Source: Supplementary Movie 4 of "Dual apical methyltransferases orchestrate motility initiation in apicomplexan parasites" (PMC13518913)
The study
The authors examine PCKMT, a SET-domain lysine methyltransferase of T. gondii, using a conditional knockout. In the strain loxPpckmt-Halo the gene is flanked by loxP sites and the protein carries a Halo tag; rapamycin activates DiCre recombinase, which removes the gene. They then test steps of the parasite's life in and out of host cells.

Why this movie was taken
It is part of a live gliding assay. Extracellular tachyzoites were placed in gliding buffer on serum-coated glass and imaged by DIC (transmitted light, no fluorescence shown) with a 100x objective, one frame per second. Three panels: left, -Rapa (not induced); middle and right, +Rapa (induced), two separate fields. Coloured dots and lines are overlays from manual tracking, one colour per tracked parasite (green; red; magenta and cyan), not fluorescent markers. Some parasites are not tracked. The printed clock, read as min:s, runs from 00:00 to 04:59. Scale bar 10 µm.

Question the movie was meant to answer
How do individual parasites behave on the glass over time, and does this differ between non-induced and rapamycin-induced parasites?

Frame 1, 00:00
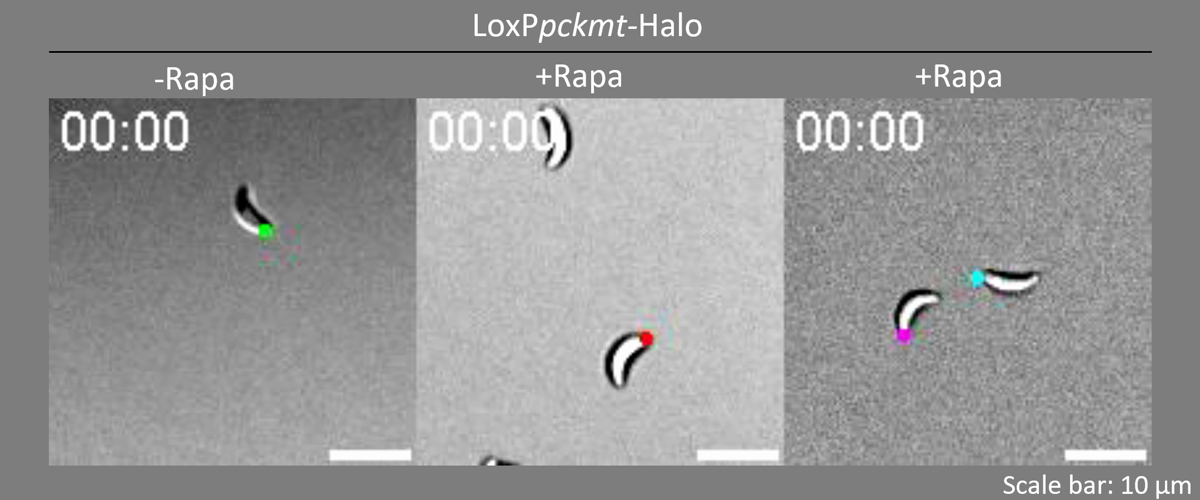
These are Toxoplasma tachyzoites outside their host cells, which must crawl on their own power to reach and invade a new one. They have no cilia or crawling protrusions. In the established model, calcium and cGMP signalling triggers micronemes to release adhesins at the apical tip. Actin filaments, assembled by a formin near the conoid, link to these adhesins, and myosin A anchored in the inner membrane complex drives them rearward, so the cell slides forward over its attachment points. Cortical microtubules hold the body in a curved shape, and on flat surfaces this typically gives circular or helical gliding and upright twirling.

The experiment asks whether this sequence still works after excision of pckmt. Another SET-domain methyltransferase, AKMT, is known to be needed for activating motility, so a role for PCKMT is plausible but untested here.

At the start, the non-induced parasite and the induced ones are all intact crescents, the tracked cells roughly 6–8 µm long, so induction has not grossly disrupted the cortical skeleton. Each tracked cell is marked at one end, but DIC does not resolve the conoid, so I cannot confirm that end is apical. One frame cannot show whether any cell is gliding, or how firmly it is attached.

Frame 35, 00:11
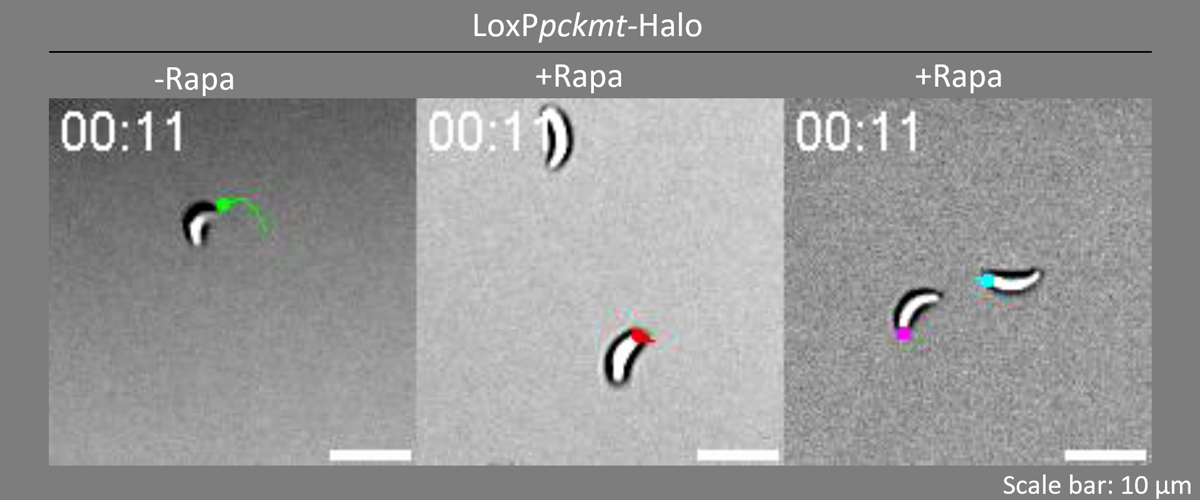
The non-induced parasite is gliding, while the three tracked induced parasites stay essentially in place. The non-induced cell advances about one body length in 11 s, curving counterclockwise. It moves in bursts: almost none in the first second, fastest over the next few, then pauses and another short push. Its curvature flips repeatedly as it advances, so it is rolling about its long axis, as in helical gliding. The actomyosin motor is probably pulling adhesins rearward in a spiral around the rigid body. The marked end trails, so it is probably the posterior.

The induced cells keep their crescent shape; one tip shifts by about 1 µm, which could be slight pivoting or passive rocking. They may lack motor activation, adhesin release or productive force transmission, or may simply be pausing. An untracked induced parasite at the field edge lies still until 6 s and then jerks almost completely out of view within a second, leaving only a sliver behind. Its tracked neighbour does not move at that moment, which argues against flow, so this may be a brief active slide or detachment, and immobility cannot be assumed for every induced cell.

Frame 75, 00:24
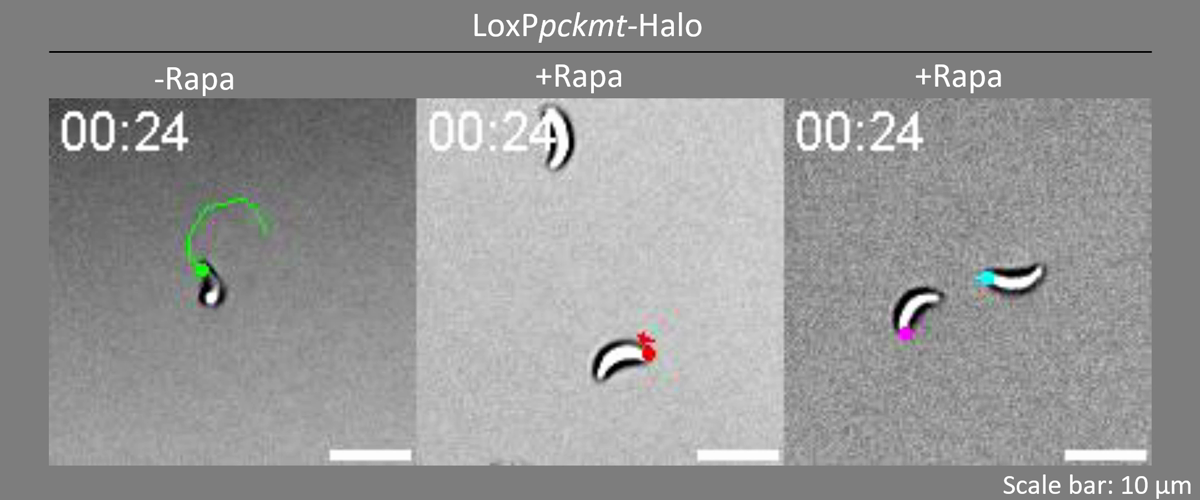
The non-induced parasite keeps its motor productively coupled to the glass, gliding another 10 µm or so in 13 s (about 0.8 µm/s), fastest around 15–17 s and slower afterwards. Its path now bends through more than half a counterclockwise circle roughly 10 µm across, while its body flips curvature and foreshortens, with part of it probably lifting off the surface. This refines my helical label: the path resembles circular gliding, with rolling mixed in. The marked end still trails, supporting a posterior identity.

One induced parasite swivels by roughly 35°, rocking partway back before swinging further, yet its body centre moves only about 1 µm. It is probably loosely or locally attached; thermal motion or weak, uncoordinated motor force could turn it. The nearby untracked induced cell stays put, arguing against a general current. The two in the other field barely move. So these cells can shift, but without sustained forward traction; a longer pause remains possible.

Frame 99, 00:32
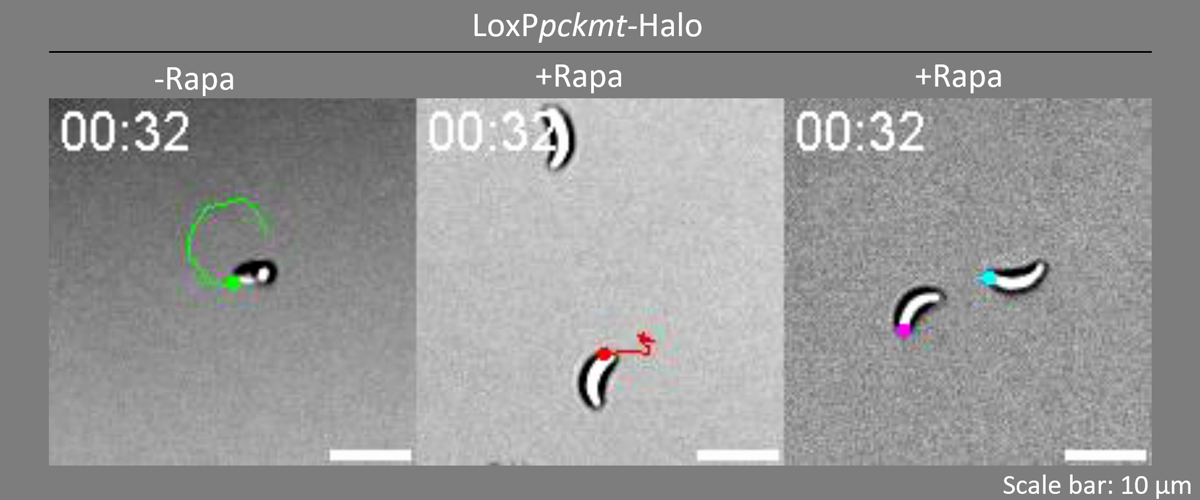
The striking change is in an induced parasite: the cell that had only swivelled now produces a short displacement that looks like real gliding. It stays still until about 29 s, then its marked end moves roughly 5 µm by 32 s. The opposite tip and body centre shift too (about 3–4 µm), and the crescent slides counterclockwise along its own curve, marked end trailing. Passive pivoting fits this less well, and its untracked neighbour stays put, arguing against flow. My earlier reading of no productive traction in this cell is therefore too strong. Its motor can probably engage, with delayed or intermittent activation; alternatively, this cell escaped excision or retains PCKMT, which DIC cannot show. The two induced cells in the other field remain immobile.

The non-induced parasite pauses with its front apparently raised, lays down and reorients by 27 s, flips its curvature by 28 s, then pushes forward from 29 s, netting about 4 µm. Its front is foreshortened again at the end, suggesting repeated cycles of lifting, rolling and traction.

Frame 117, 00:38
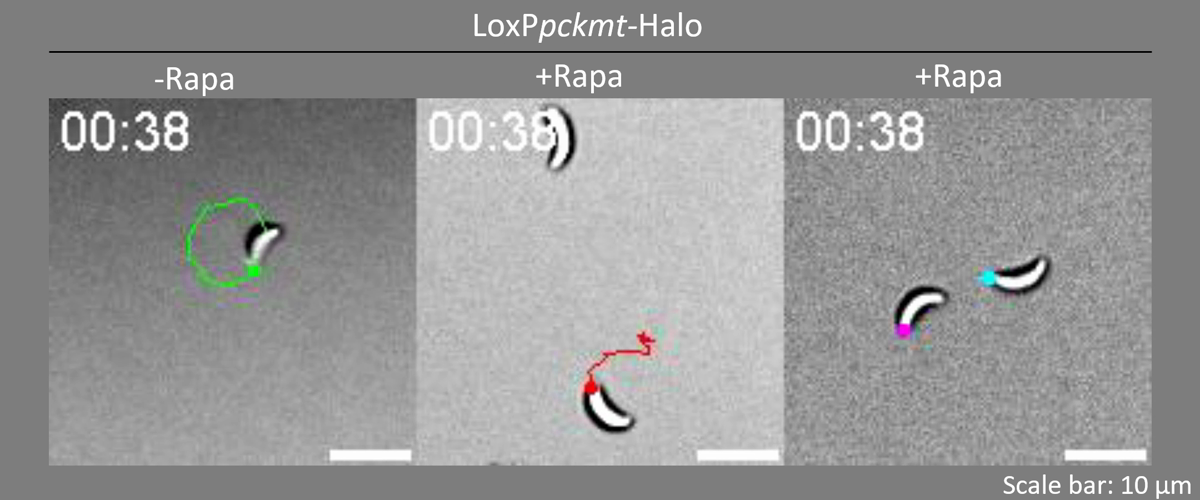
The induced parasite that began moving keeps gliding, so its late start was not a single slip. After almost no progress until about 34 s, it pushes forward quickly and then more slowly. Both tips and the body centre advance roughly 4 µm, and the crescent follows its own curve counterclockwise with the marked end trailing. Unlike the non-induced cell it shows no curvature flip, which fits classic circular gliding. Its actomyosin motor can therefore probably transmit force to the glass. Whether it lacks PCKMT is still unknown, so this could be residual activity without PCKMT or a cell that escaped excision. Its untracked neighbour and both cells in the other field remain still, so activation may be what varies among induced cells.

The non-induced parasite repeats its cycle: its raised front comes down and swings round by 34 s, the body straightens and flips curvature by 36 s, then its rear follows. The rear nets only about 3 µm, but the front has reached the start of the track, nearly closing the circle.

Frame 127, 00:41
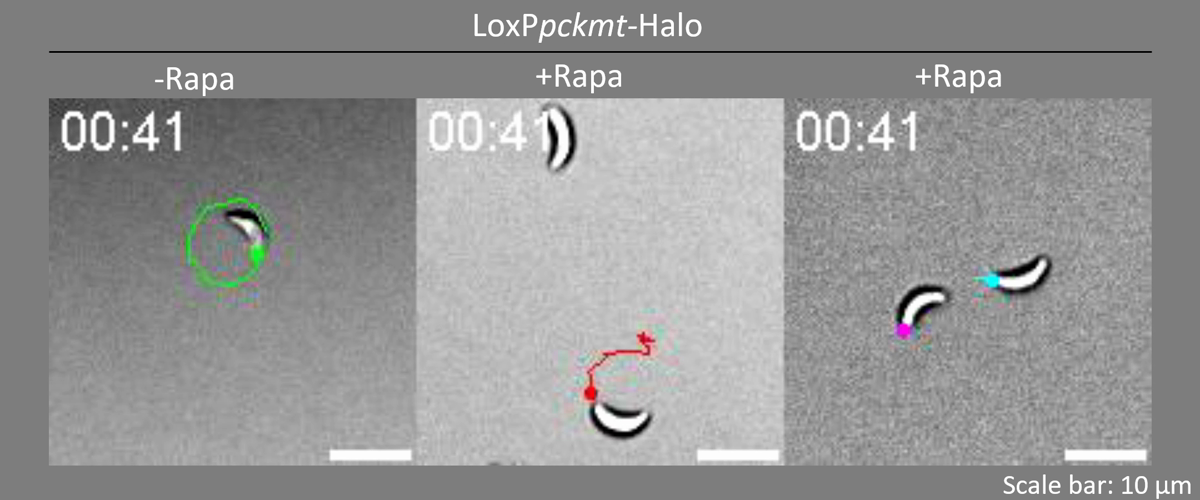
The non-induced parasite starts a second lap. Over 38–40 s its front is foreshortened, probably lifted off the glass, while the rear creeps forward. By 41 s the front has come down about 6–7 µm further round, and the body's curvature has reversed from bending away from the circle to lying along it. The rear advanced only about 2 µm, so most of this step is rolling and reorientation rather than traction. Since the same order has now recurred several times, a lift, roll and re-attach cycle probably paces this cell's gliding.

The moving induced parasite barely shifts until 40 s, then in one second slides about 2 µm along its own curve, turning roughly 30° counterclockwise with no curvature flip. Its motor still delivers force in short bursts between stalls, perhaps because adhesion or motor engagement is intermittent. The other induced cells stay put, apart from a roughly 0.5 µm shift in one that is too small to call gliding.

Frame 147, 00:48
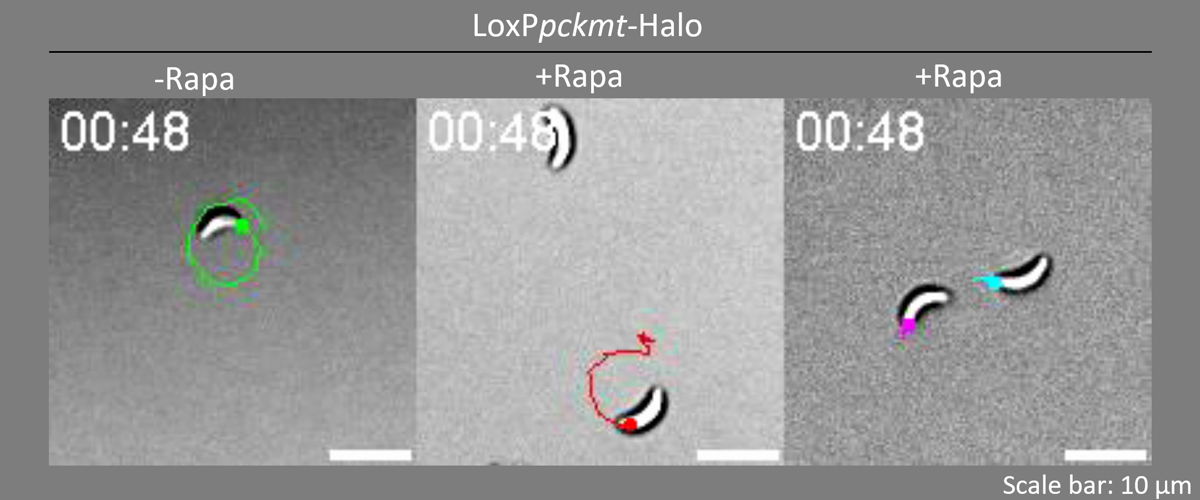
The non-induced parasite completes another roll-and-lift cycle, and its front has now come down at about 27, 34, 41 and 48 s. That roughly 7 s rhythm strengthens my idea that the cycle paces its gliding. Its body straightens and reverses curvature over 42–43 s, then foreshortens until 47 s as it probably rears off the glass, and by 48 s lies along the circle again. The rear advances about 4 µm, mostly between 44 and 46 s, so the motor pulls while the front is raised, presumably through adhesions near the rear.

The moving induced parasite again glides in a burst. It stalls until 43 s, slides 3–4 µm along its curve by 46 s while turning about 40°, then stops; only its marker shifts afterwards. Still without a flip, it has traced over half a circle, so it can steer and pull normally for short periods but may struggle to sustain traction. The other induced parasites remain essentially still, with only marker-sized shifts.

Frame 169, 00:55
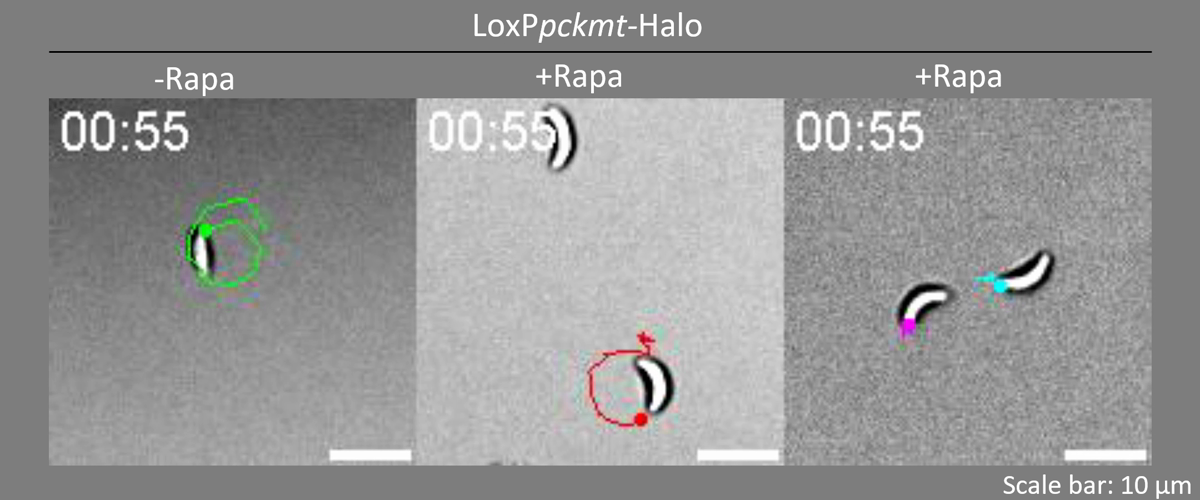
The moving induced parasite is now gliding about as far as the non-induced one, so my suggestion that it struggles to sustain traction looks weaker. It stalls until 49 s and makes a roughly 1 µm step by 50 s. After another near-halt it slides on from 52 s, fastest in the last second. Both tips advance 4–5 µm and the body turns about 60° counterclockwise without flipping its curvature, so its front almost closes the circle. The tracking dot lags behind the cell at the end and understates this. Its motor can therefore pull the cell round the circle in repeated short bursts, though its PCKMT status is still unknown.

The non-induced parasite reverses its curvature by 50 s, foreshortens at 52 s as its front probably rears, and lays that front down along the circle by 54 s, keeping its roughly 7 s rhythm. Its rear advances 4–5 µm, about equally before and after 52 s, so traction continues through the swing and landing of the front.

The other induced cells are not as fixed as single steps suggest. One in the other field has crept about 2.5 µm and turned roughly 30° counterclockwise since the start, marked end trailing, at about 0.05 µm/s. That is more than ten times slower than the non-induced cell, and could be very weak gliding or a loosely held cell being nudged.

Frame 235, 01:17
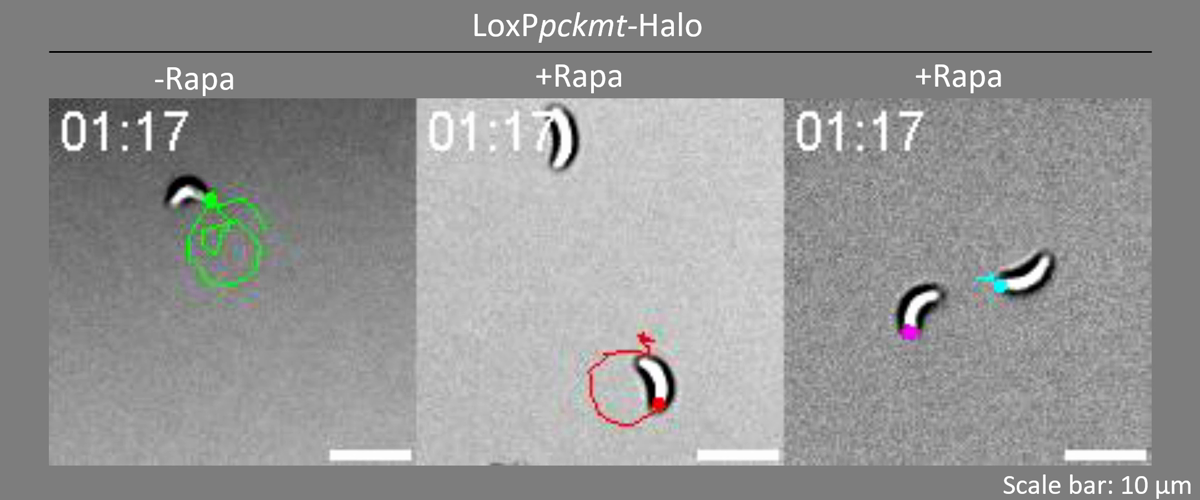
The non-induced parasite breaks out of its circular path, swinging its front round while its rear traces a tight loop, before gliding off in a new direction. By 59–60 s its body is strongly foreshortened, so the front has probably reared. By 62 s it lies almost opposite to its earlier heading, then foreshortens again at about 68 s, points away from the old circle by 73 s and foreshortens once more at 76 s. Its marked end covers roughly 9 µm by 72 s but nets less than 3 µm, then moves about 3.5 µm in the last 4 s. The early turning resembles part of a twirl, probably produced when the motor works against adhesions limited to the posterior; wider contact may then restore forward traction. Rearing still recurs about every 8 s, so the cycle continues even while the heading changes completely.

The moving induced parasite settles by 59 s and then stalls for about 18 s, its longest halt since starting. This revives my suggestion that it struggles to sustain gliding, though a normal pause remains possible. Of the induced cells in the other field, the one that had been creeping stops, while its neighbour pivots by about 12° and slips back under 1 µm.

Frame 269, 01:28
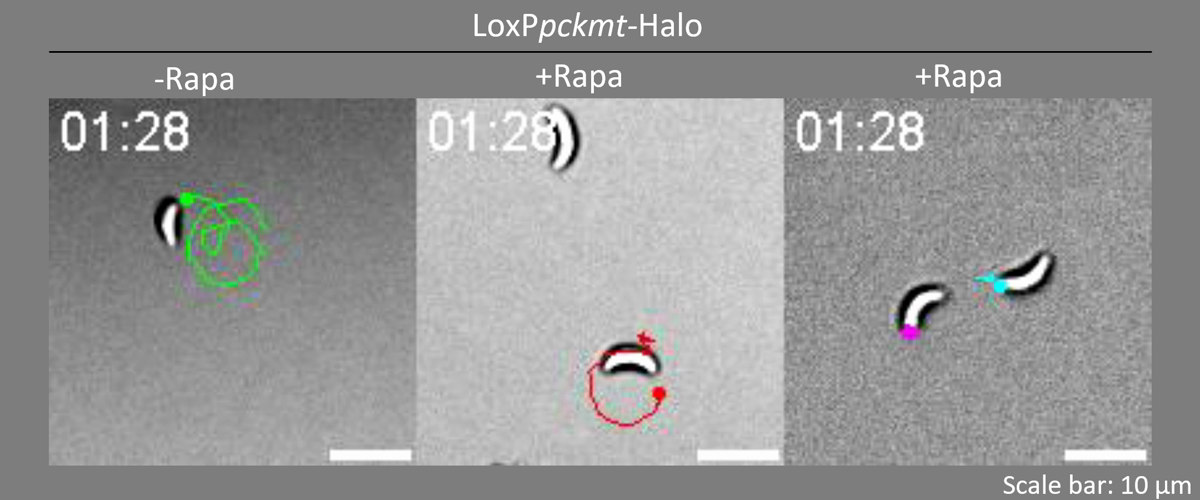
The stalled induced parasite gets going again, so its long halt was a reversible pause rather than a final loss of motility. It stays put until 83 s, about 24 s after settling, then both tips slide roughly 4–5 µm by 88 s while the body turns about 60–70° counterclockwise, again without flipping its curvature. It is starting to retrace its earlier circle, though its tracking dot stays behind and misses this movement. Force transmission evidently still works once engaged; the long gap probably reflects intermittent activation or adhesion, and cannot by itself be assigned to PCKMT loss.

The non-induced parasite continues its roll-and-lift cycle at close to the earlier pace, foreshortening at 85 s, about 9 s after the previous time. Its curvature reverses by 80 s and its rear advances about 3 µm, mostly by 83 s. The body then foreshortens, and its front swings about 90° counterclockwise around a nearly fixed rear, landing by 88 s. Traction and reorientation are therefore largely separate this time. The other induced parasites remain still.

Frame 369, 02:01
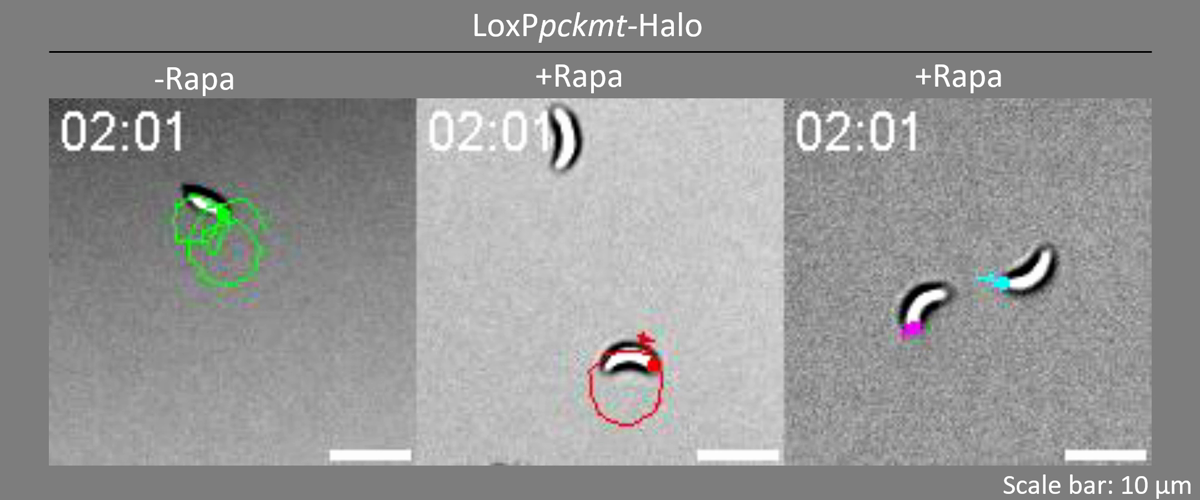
The non-induced parasite keeps gliding and turns back on itself, swinging its heading counterclockwise through about two-thirds of a turn in a loop tighter than its first circle. Its rear travels about 14 µm in 33 s, averaging 0.4 µm/s, roughly half its early speed. About half of that comes at 93–104 s; afterwards the rear creeps while the front swings from up-ahead to back over its own path. The body bends along the circle at 88, 104 and 121 s, but away from it at 99 and 110 s, and foreshortens at about 94, 102 and 116 s. So rolling and probable lifting continue, slowing towards the end, with traction and steering still loosely coupled.

The induced parasite that had resumed gliding is stationary almost throughout, its longest halt so far; the tracking dot merely catches up with its rear. Having restarted from a 24 s pause before, it may do so again, but movement now takes up a smaller share of its time. This fits intermittent motor activation or adhesion better than a broken motor, though its PCKMT status remains unknown. One induced cell in the other field creeps again, by under 1 µm with a turn of a few degrees; none of the others glides freely.

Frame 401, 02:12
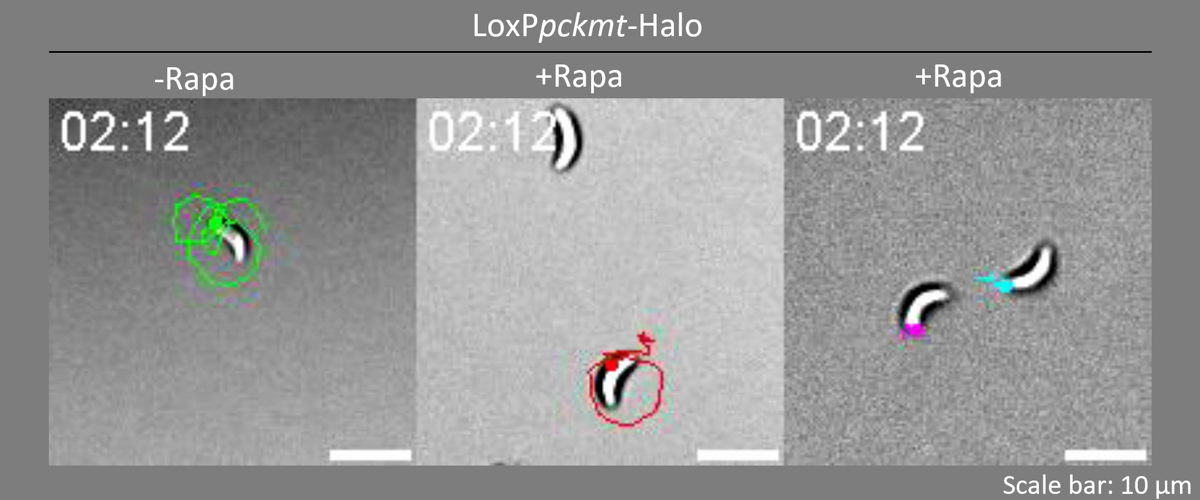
The moving induced parasite restarts again after a halt of roughly 35 s, its longest so far, so its gliding machinery can still be re-engaged. It is still at 122 s, edges forward about 1 µm by 125 s, pauses, then slides from 126 to 130 s and has almost stopped by 132 s. Its front advances about 5 µm and its rear 3–4 µm, while the body turns about 60° counterclockwise along its old circle without flipping its curvature. The force and steering of each burst look unchanged although its recent pauses have been long, which favours a fault in starting or maintaining motility over a weak motor; one cell of unknown PCKMT status cannot establish this.

The non-induced parasite mostly reorients. Its front swings from up-ahead to nearly the opposite side, while its rear nets only 1–2 µm. The body foreshortens around 126–127 s and lies down again by 132 s, so it probably reared and pivoted on posterior adhesions, as it did earlier. The other induced parasites barely move.

